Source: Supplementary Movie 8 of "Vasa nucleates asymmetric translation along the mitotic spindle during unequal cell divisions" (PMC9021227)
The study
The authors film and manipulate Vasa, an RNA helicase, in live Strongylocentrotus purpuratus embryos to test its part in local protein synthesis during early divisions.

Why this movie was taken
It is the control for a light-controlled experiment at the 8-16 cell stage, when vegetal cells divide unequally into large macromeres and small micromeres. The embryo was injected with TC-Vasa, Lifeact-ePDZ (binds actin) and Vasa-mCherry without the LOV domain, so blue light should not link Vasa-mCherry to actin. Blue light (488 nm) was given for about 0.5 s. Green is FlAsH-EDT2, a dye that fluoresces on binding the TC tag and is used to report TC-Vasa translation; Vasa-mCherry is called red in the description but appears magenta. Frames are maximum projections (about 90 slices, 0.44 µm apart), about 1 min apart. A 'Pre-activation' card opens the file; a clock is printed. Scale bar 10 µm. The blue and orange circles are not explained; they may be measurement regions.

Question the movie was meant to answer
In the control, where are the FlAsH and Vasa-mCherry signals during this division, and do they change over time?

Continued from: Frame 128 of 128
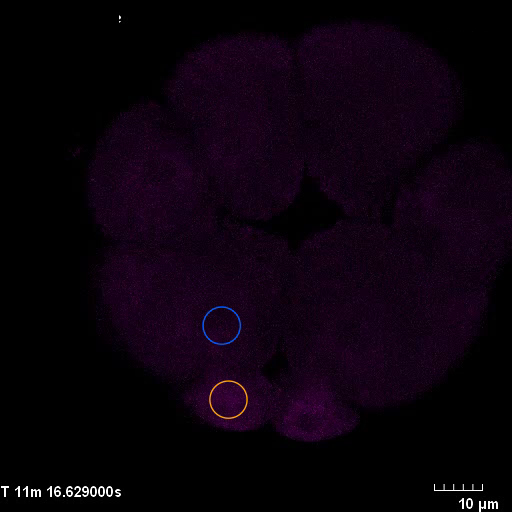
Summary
Vegetal blastomeres of the 8-16 cell embryo divide unequally, giving the micromeres more Vasa, which other work links to local translation and the germline lineage. At 0 s, Vasa-mCherry already fills the later vegetal cell's probable spindle unevenly, about one and a half times brighter at the micromere end. By 1 min 53 s that band has split; the macromere patch fades in place and is nearly gone by about 5 min, while the micromere stays richer even as it dims.

Animal blastomeres follow: their Vasa bands lengthen from about 10 to 16 µm by 4 min 23 s, furrows cut them by 5 min 38 s, and the paired patches disperse between 6 and 11 min, probably as spindle remnants disassemble. By 11 min 17 s, Vasa surrounds a dark oval in the right micromere, and more weakly in one mesomere, probably reforming nuclei.

FlAsH-labelled TC-Vasa starts slightly enriched in the micromeres and builds up there, about sevenfold in the left one and nearly fourfold in the right, while the macromere interior stays almost empty. Synthesis, retention and slow dye binding could each contribute.

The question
The movie answers the location question clearly for Vasa-mCherry and partly for FlAsH. Vasa-mCherry goes from spindles (frame 113) to diffuse cytoplasm (frame 128), dims overall, stays richest in micromeres and never forms a cortical rim, as expected without LOV. In the companion embryo with LOV (Supplementary Movie 9), Vasa does line the cell surfaces and FlAsH appears in all blastomeres, so a rim would have been visible here. FlAsH in the control is micromere-biased and increases (frames 80-95; merged, 43-59), with only brief, faint patches over the animal spindles.

Whether light changed anything is unresolved: the pre-activation view (frame 15) shows no FlAsH and has no timed series. The late FlAsH rise also lifts the background. The merged and single-channel sequences replay one embryo, and FlAsH accumulation alone does not prove local translation.

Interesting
1. The later vegetal spindle carries more Vasa at its micromere end before separation (frame 113), as reported earlier in this species (PMC6706577). Vegetal cortical factors may favour binding at that pole. I am fairly confident of the asymmetry, less so of its cause. Test: image Vasa with tubulin and normalise to microtubule density, then disrupt vegetal polarity or shift the spindle.

2. TC-Vasa and Vasa-mCherry separate. At 0 s the left macromere's circle holds about four fifths of the micromere circle's Vasa but almost no FlAsH (frames 80, 113), and FlAsH later rises sevenfold in the left micromere while its Vasa falls by about a fifth (frames 80-95, 113-128). Accumulation may not need spindle-bound Vasa, although bleaching, slow dye binding and poorer detection deep in large cells weaken this. Moderate confidence. Test: block translation after division, and compare with a stable, pre-made TC protein and a bleaching control.

3. FlAsH over both animal spindles rises about threefold by 1 min 53 s, while Vasa there stays almost constant, then fades by the end of cleavage (frames 80-89). TC-Vasa might be made or captured at anaphase and then released. The signal is small, so confidence is moderate for the pulse and low for its cause. Test: repeat it in many embryos with translation blocked just before anaphase, and with a Vasa mutant impaired in spindle translation such as C3 (PMC12925329).

